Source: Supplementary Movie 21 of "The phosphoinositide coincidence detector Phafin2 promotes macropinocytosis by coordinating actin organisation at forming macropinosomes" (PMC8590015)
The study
The authors use live imaging of cultured human cells, mainly hTERT-RPE1 retinal pigment epithelial cells, to ask how Phafin2, a protein with two lipid-binding domains (PH and FYVE), is brought to membranes and what it does there during macropinocytosis, the actin-dependent uptake of extracellular fluid into large vesicles.

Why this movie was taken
It tests a truncated Phafin2 lacking its acidic C-terminal tail (Phafin2ΔC), overexpressed in cells that are treated with GSK-A1, an inhibitor of PI4KIIIα, the main source of the lipid PtdIns4P at the plasma membrane. Green is GFP-tagged Phafin2ΔC. It is a single panel, with images every 15 s; the printed clock runs from 0 to 1800 s (30 min). The exact moment of drug addition is not marked in the frames seen. The cell line is probably RPE1, but is not stated for this movie. The scale bar is unlabelled (10 µm in the related figure).

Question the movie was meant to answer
Does inhibiting PI4K change where Phafin2ΔC is found in the cell, or the cell's shape and surface, and over what time?

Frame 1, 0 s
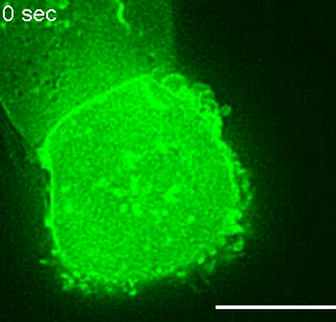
This cell holds Phafin2ΔC on its plasma membrane and has the compact, knobbly shape of a contracted, blebbing cell. The GFP-tagged protein forms a nearly continuous rim, including along the smooth border with a dimmer, probably lower-expressing neighbour, above a large diffuse cytosolic pool.

Phafin2 reads membrane lipids through two domains. Its FYVE domain binds PtdIns3P, typical of endosomes and maturing macropinosomes. Its PH domain binds PtdIns3P and, more weakly, PtdIns4P, and is restrained by the acidic tail [PMC10178739], so removing the tail probably favours binding to the plasma membrane. PI4KIIIα keeps that membrane stocked with PtdIns4P, which is also the precursor of PtdIns(4,5)P2, a lipid that helps tie the actin cortex to the membrane. Blocking the kinase with GSK-A1 therefore asks whether the rim depends on this supply; a loss could reflect either lipid falling.

The free edges carry crowded, ring-outlined knobs and short spikes, whereas the neighbour-facing side is even. In another cell of this study, driving Phafin2 onto the plasma membrane makes the cell round up and cover itself with similar ring-outlined blebs, so the excess membrane-bound protein is a likely cause here; some rings may be curled ruffles. Brighter patches inside the cell are probably endosomes or macropinosomes holding the protein through FYVE, though surface folds could look similar. Because drug addition is unmarked, I treat this as the starting state, not as proven untreated.

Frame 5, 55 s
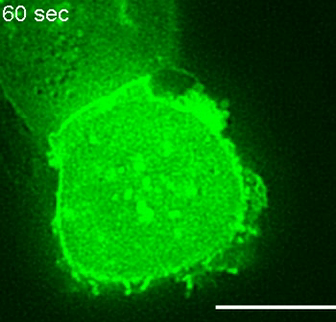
Over this first minute Phafin2ΔC stays on the plasma membrane, while the free surface remodels within 15 s steps. The rim is as clear at 60 s as at the start, including beside the neighbour. Nothing yet marks drug addition, so this fast turnover is best read as the cell's steady behaviour while carrying the protein.

Separate ring-like blebs or ruffles near the neighbour have packed into one dense, bright mass, probably stacked membrane folds rather than fresh recruitment alone. Beside it the cell margin has drawn back, and a dark space opens by 30 s and is spanned by a thin membrane arc at 60 s. A large bleb should fill with this cell's diffusible cytosolic protein, so fluid beneath a ruffle or the neighbour's edge seems likelier; uptake is not shown. On the opposite flank, a lacy cluster of loops swells out between 45 and 60 s, and distinct short fingers mark the lower edge. The internal patches shift but persist, as expected of mobile endosomes.

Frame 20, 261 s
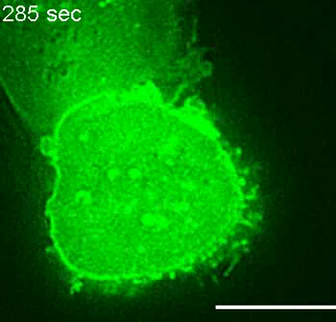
Nearly five minutes in, Phafin2ΔC is still bound to the plasma membrane, so this cell keeps the lipid that holds it there. The rim remains sharp against the cytosol, even along smooth, unfolded stretches where stacked membrane cannot explain it. No drug addition has been marked, so this persistence describes the cell's own steady state and says nothing yet about PI4K.

The surface keeps turning over, but its protrusions become smaller. The lacy cluster breaks into small loops by 90 s, and that flank then carries short knobs and fingers. The dense fold mass flattens gradually, while the lower margin loses many of its fingers. This is probably ordinary turnover of blebs and ruffles. From about 180 s the opposite side also buckles inward, hinting at local contraction.

The dark space closes without a visible vesicle entering. Faint, mobile folds later beside it probably belong to the dimmer neighbour. Internal patches persist, and one near the indented side looks ring-like at 285 s, consistent with a labelled vesicle membrane.

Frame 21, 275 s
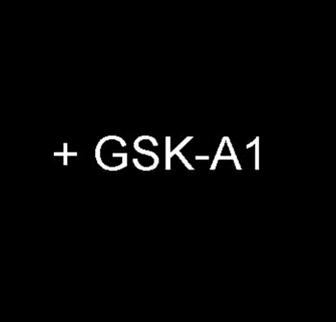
The cell now meets the PI4KIIIα inhibitor: a "+ GSK-A1" card follows the 285 s image, so drug addition falls at about 285 to 300 s on the printed clock. No cell is visible here, so no response can be read yet.

The first five minutes therefore serve as the untreated baseline. In it, Phafin2ΔC held its plasma-membrane rim while small knobs and ruffles formed and vanished. The shrinking of the protrusions and the inward buckling of one flank began before the drug, so they reflect the cell's own cortical activity, and similar changes later cannot automatically be credited to it.

From here, PtdIns4P should fall as existing lipid is consumed or transported away without resupply, probably over minutes. If the PH domain depends on it, Phafin2ΔC should leave the smooth rim and enter the cytosol, while FYVE-bound, PtdIns3P-positive vesicles might keep their label. If the bound protein drives the blebbing, the surface should also calm.

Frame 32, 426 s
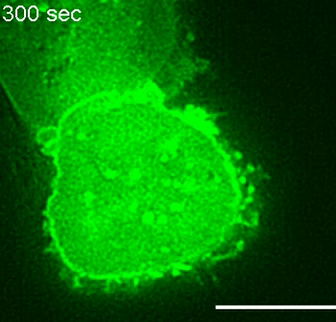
At the start of the treated period, 300 s on the printed clock, Phafin2ΔC is still firmly on the plasma membrane. That is expected: blocking PI4KIIIα stops new PtdIns4P from being made but does not destroy the existing lipid, and no more than about 15 s of clock time separates this image from the last one before the drug card. The smooth, neighbour-facing rim stands out clearly above the cytosolic pool, so it is the best place to watch for later release.

The cell keeps its irregular surface. Dense folds sit at the neighbour contact and on the adjacent shoulder, loops project from the gently indented flank, and knobs and short fingers line the opposite and lower margins. Many rounded internal patches also keep their label, probably endosomes or macropinosomes held through FYVE and PtdIns3P. None of this can yet be called a drug effect.

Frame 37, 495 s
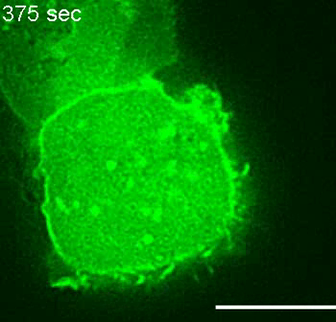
About 75 to 90 s into GSK-A1 treatment, Phafin2ΔC still holds to the plasma membrane. The rim stays distinct along the smooth neighbour-facing border, with no clear matching rise in the cytosol, so enough binding lipid seems to remain. PtdIns4P may already be falling below what this rim can reveal.

The surface, however, keeps reorganising. The compact fold mass on the shoulder loosens from 345 s and by 375 s has opened into lacy loops, while the margin beside it dips inward. This looks like packed ruffles unfolding, probably through actin turnover, rather than loss of the protein. On the opposite flank, the loops disappear as the cell corner swells outward, filled with cytosol and only weakly rimmed around 345 to 360 s, then bordered clearly again at 375 s. That suggests bleb-like expansion, although a tilted membrane would also blur the rim. Curled folds also grow at the lower corner.

Similar remodelling preceded the drug, so it cannot yet be attributed to it. Internal patches move but remain labelled.

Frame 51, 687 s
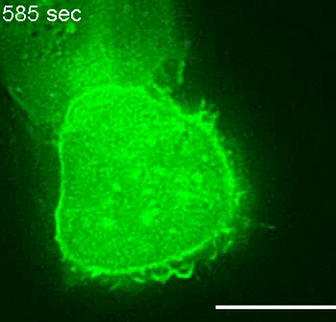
Nearly five minutes into GSK-A1, Phafin2ΔC remains on much of the plasma membrane, but its neighbour-facing rim stands out less from the cytosol. This could be early release as PtdIns4P falls. However, the indented flank and lower margin stay clearly rimmed, so local membrane tilt or overlap with the neighbour is at least as likely; global lipid loss should weaken every side.

The cell body also narrows as its upper flank draws inward, mostly after 510 s, suggesting cortical contraction or loosened adhesion. Loops erupt on this flank from 405 to 510 s, then disappear, leaving it smooth by 555 s. The shoulder's lacy folds collapse into a dense band around 450 to 510 s, then thin to short spikes, while new loops form below. Ruffling therefore continues, with no clear drug-specific change.

Internal patches, crisp until 450 s, become fainter and more diffuse. Endosomes may be losing label or leaving focus; FYVE-held vesicles would not be expected to depend directly on PtdIns4P.

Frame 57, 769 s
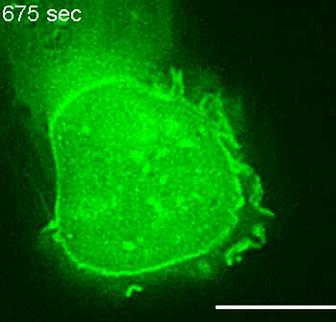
Five to six and a half minutes into GSK-A1, this cell changes how it moves its surface: small knobs and loops give way to broad ruffles, while Phafin2ΔC still holds to the plasma membrane. From 615 s the margin opposite the indented flank throws out broad, faint veils edged by bright curled folds, which change shape every 15 s and by 675 s stand well clear of the cell body. Folds that look detached are probably curtains of membrane cut by the focal plane. Such sheets need active actin assembly, so the cell has probably moved from pressure-driven blebbing toward actin-driven ruffling; no fold is seen sealing into a macropinosome. This is the first clear change of surface behaviour after the drug, though one cell cannot prove the cause.

Meanwhile the lower margin loses its loops and fingers and is nearly smooth by 660 s, yet carries one of its sharpest rims so far. The neighbour-facing rim also regains its contrast, so its earlier fading was probably tilt or focus. The body is narrowest near 630 s and then broadens by about 6% by 675 s, arguing against sustained contraction.

Internal patches are distinct again, so their earlier fading was probably focus rather than label loss. An elongated one, visible from 600 to 645 s, may be a tubular endosome or a surface fold.

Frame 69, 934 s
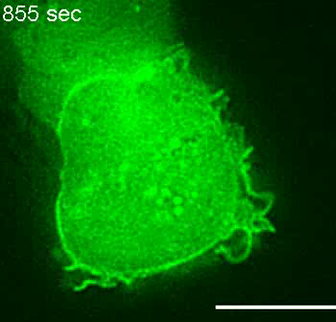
Between six and a half and nine and a half minutes into GSK-A1, Phafin2ΔC is still firmly on the plasma membrane, and the cell keeps ruffling. Averaged around its outline, the rim stands out from the cytosol at least as well as before the drug, and best along the smooth lower margin. It weakens only locally, at the indentation and along the shoulder by 855 s, so membrane tilt explains those patches better than release from falling PtdIns4P.

The ruffles change form: broad veils persist until about 795 s, then closed loops line the free margin. Their interiors are darker than the cytosol, so they are probably cup-like folds around fluid or thin sheets rather than cytosol-filled blebs. The lower margin also ruffles again from 705 s, so its smoothing was temporary. By 855 s the shoulder bulges outward, filled with cytosol.

Small dark spots become clearer in the cytosol from 795 s, beside rounded labelled vesicles. They exclude Phafin2ΔC and could be unlabelled vacuoles or other organelles newly in focus; none can be traced to a closing cup.

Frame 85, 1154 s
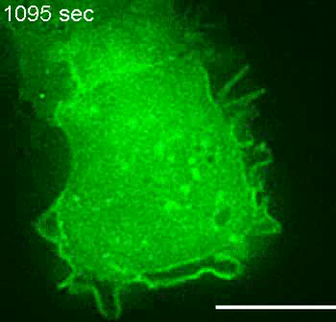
Between about nine and a half and thirteen and a half minutes into GSK-A1, this cell probably takes up fluid, and its plasma-membrane rim starts to fade. The busiest ruffling corner holds two small Phafin2ΔC-ringed, dark-centred structures at 900 s and a larger ring deeper in at 960–1005 s. From 1005 s dark pockets lie beneath the folds there: two sit side by side at 1020–1035 s, a single lobed one remains at 1050 s, and by 1095 s a dark, weakly rimmed vacuole lies inside the margin. The pockets may fuse, or one may leave the focal plane. This is the best macropinosome so far, followed almost from the folds inward, though the moment of sealing cannot be resolved and deep cups cut by the focal plane could look alike.

Phafin2ΔC still outlines the new folds, including a long one along the lower edge at 1095 s. The indented flank, however, sinks further inward after 1020 s and its rim becomes faint, and the lower and neighbour-facing rims lose contrast too. Since several sides weaken together, partial release as PtdIns4P falls now becomes likely, although the shape change still contributes.

Labelled endosomes cluster around 975–1020 s, then spread out, so internal vesicles keep their protein, presumably through FYVE.

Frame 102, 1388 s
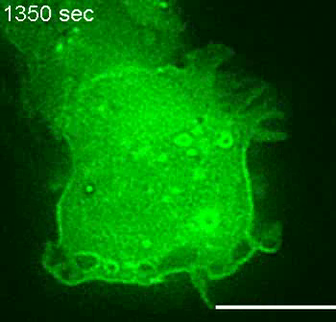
Between about thirteen and seventeen and a half minutes into GSK-A1, this cell coats an internal vacuole with Phafin2ΔC while losing much of the protein's contrast on its surface. The dark, weakly rimmed vacuole near the ruffling corner has a complete bright ring by 1110 s, 15 s after it was barely outlined, and the ring stays about 20% above the cytosol through 1350 s. That fits the sustained FYVE-PtdIns3P binding of endosome-stage macropinosomes, which lasts minutes, better than the roughly 40 s PH-dependent phase [PMC10178739]. Its lumen narrows after 1215 s and is almost gone at 1350 s. The vesicle may be losing fluid and membrane, or drifting out of the focal plane.

A second vesicle forms at the free flank: a pocket among the folds at 1260–1275 s is pear-shaped and points toward the surface at 1290 s, rounds into a ring by 1335 s and shrinks by 1350 s.

The neighbour-facing rim is sharp again at 1185–1215 s, so tilt caused part of its earlier fading. Around the cell, though, the rim's excess over the cytosol is now roughly half of what it was, and near 1275 s the flank is hardly rimmed. The free and lower margins sharpen again at 1320–1350 s, so release is partial. Ruffling continues, ending with dark, ring-bounded compartments along the lower margin, probably cups or new macropinosomes.

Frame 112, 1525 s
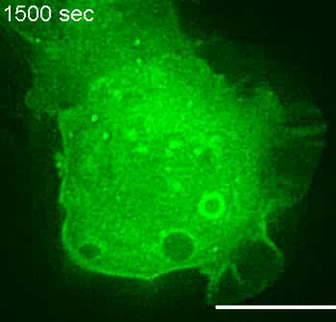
Between about seventeen and a half and twenty minutes into GSK-A1, this cell appears to complete a macropinosome. The crescent-shaped compartment behind the lower margin gains a Phafin2ΔC rim on its inner side by 1380 s and all round by 1410 s, already clear of the margin, and rounds up by 1455 s. Its rim is strongest at 1410–1425 s, then fades to near the cytosol by 1500 s. Wild-type Phafin2 labels new macropinosomes for about 40 s before returning with PtdIns3P [PMC10178739], so this may be that early phase ending, or simply loss of label carried in from the plasma membrane.

The older vesicle instead keeps a thick ring, about 30% above the cytosol, as expected of FYVE binding. Its lumen reopens by 1425 s, so the earlier narrowing was probably focal drift, not fluid loss.

From about 1410 s the free flank spreads a broad, thin, ribbed sheet, probably actin-driven, and the cell looks flatter and better spread there. The rim behind the sheet blurs and the neighbour-facing rim fades, while the lower rim remains distinct. Flattening explains some of this, but the surface rim stays weak overall while the vesicle coat does not, which suits partial release of PH-bound protein with FYVE binding spared and argues against simple bleaching.

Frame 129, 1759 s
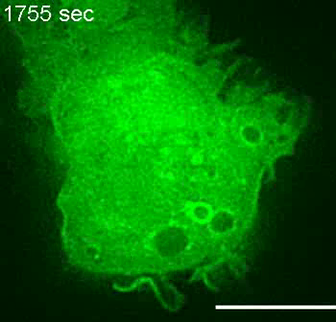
Between about 20 and 24 minutes into GSK-A1, this cell probably internalises another macropinosome, so the treatment has not stopped large-scale uptake. Cup-like loops stand at the lower corner at 1635 s. A dark compartment lies behind the folds there by 1665 s, is oval at 1710 s, and by 1755 s is round, thinly rimmed and deeper, beside the older vesicle. At the free flank a small ringed vesicle appears at 1665–1680 s, shrinks at 1695 s and is gone by 1710 s; it may have collapsed, fused back or left focus. A different one, dark at 1740 s, is ringed by 1755 s.

The older vesicle keeps its thick Phafin2ΔC coat, shrinks slightly and from 1680–1695 s carries a bright side projection. This could be a docked endosome or a recycling tubule; Phafin2 is known to recruit JIP4 to tubulating parts of macropinosomes [PMC8325962]. The large vacuole's rim has sunk to about the cytosolic level, so it has not gained a comparable coat.

The broad sheet withdraws by 1590 s after a brief return at 1545 s, leaving a tapered point probably held by adhesion; by 1755 s that flank has broadened again. The surface rim is now weak on most sides, only slightly above the cytosol after 1650 s, while the older vesicle's coat is as strong as ever. Partial release of Phafin2ΔC from the plasma membrane, with vesicle binding spared, is the simplest reading, though some folds and the free flank keep label.

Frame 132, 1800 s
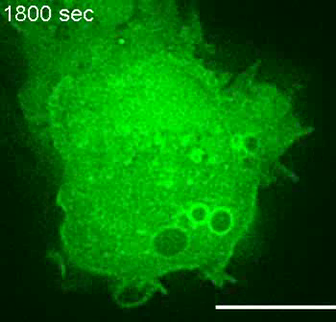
This cell matures a new macropinosome in the final 45 s, showing that Phafin2ΔC can still be recruited to vesicles about 25 minutes into GSK-A1. The vesicle beside the older one is thinly rimmed until 1770 s, then brightens at 1785 s and carries a thick, complete coat by 1800 s, about 20% above the cytosol, without changing size. The older vesicle next to it does not brighten, so focus is an unlikely cause. That suggests recruitment rather than membrane concentration, probably FYVE binding as PtdIns3P appears. The large vacuole still has only a thin rim, so it may be maturing differently or remain open to the surface.

The flank vesicle also brightens and narrows until 1785 s; at 1800 s a small bright ring lies beside a dark, weakly rimmed vacuole, but their relation to it is unclear. A curled fold on the lower margin opens into a broad loop, so ruffling continues.

The plasma-membrane rim, by contrast, is at its weakest, barely above the cytosol along most of the body, though short free stretches and folds keep some label. Phafin2ΔC has thus largely, but not completely, left the smooth surface while staying on vesicles, as expected if PtdIns4P supports the PH-bound pool. The crowded knobs of the start are gone. Flattening adds to the loss of contrast, and without a PtdIns4P reporter the extent of depletion remains unknown.

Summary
Phafin2ΔC shuttles between cytosol and membranes, through a PH domain that can bind plasma-membrane phosphoinositides and a FYVE domain that binds endosomal PtdIns3P. Before GSK-A1, it outlines the plasma membrane of a compact cell covered in small bleb-like knobs. GSK-A1 arrives between 285 and 300 s. PtdIns4P should then fall, but it is not measured here. The rim stays clear until about 1000 s, nearly twelve minutes into the drug. Meanwhile, from about 600–615 s, the knobs give way to broad, probably actin-driven veils. From 1000 to 1100 s the rim loses contrast on several sides and is weakest at the end, although free and lower stretches briefly sharpen, as at 1350 s. The cell probably internalises macropinosomes: one, traced from pockets at 1005 s, gains a lasting Phafin2ΔC coat by 1110 s, a large vacuole is ringed by 1410 s, and another vesicle gains a thick coat between 1770 and 1800 s. A broad, thin sheet spreads from about 1410 s and later withdraws.

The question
Yes, gradually and incompletely. Relative to the cytosol, the rim stands about 17–20% higher at 600–1000 s but only about 8% higher after 1100 s, and less still at the end. The first macropinosome's coat stays 16–40% above the cytosol throughout. Bleaching therefore does not explain the difference, and loss of PH-bound protein with FYVE binding spared is the best reading; the authors likewise describe displacement from the plasma membrane. Membrane tilt and spreading also lower the contrast, and clipping hides the brightest early rim. The surface changes from crowded knobs to veils, cups, a thin sheet and spiky edges. The body narrows until about 630 s, then widens by about 16% by 1500 s, back to roughly its starting size. The authors describe this as rescue of retraction and blebbing. One cell without a vehicle control or PtdIns4P reporter cannot prove cause.

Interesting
1. The shape change comes first: veils replace knobs near 600–615 s, while the rim is still sharp, some six to eight minutes before it clearly weakens. Blebbing may stop after a small loss of bound protein that this contrast cannot show, or because PtdIns(4,5)P2 or cortical tension changes directly. The order is visible, the cause a guess. A PtdIns4P reporter, a PtdIns(4,5)P2 reporter and F-actin imaged together, with vehicle and inhibitor-only cells lacking Phafin2ΔC, would separate these.

2. One vesicle gains its coat within about 30 s (1770–1800 s) at constant size while its neighbour's coat does not brighten, suggesting a switch-like recruitment step. I am fairly sure of the recruitment, less of the lipid. A VPS34 inhibitor and a FYVE-dead Phafin2ΔC would test whether PtdIns3P sets this timing.

3. Neighbouring vesicles differ at 1800 s: two carry thick coats, while the large vacuole's rim faded within about 90 s of enclosure and never returned in the next five minutes. It may lack PtdIns3P or remain open to the surface. The difference is clear, its cause uncertain. A PtdIns3P probe, Rab5 and a pulse of fluid dextran followed by washout would test this.

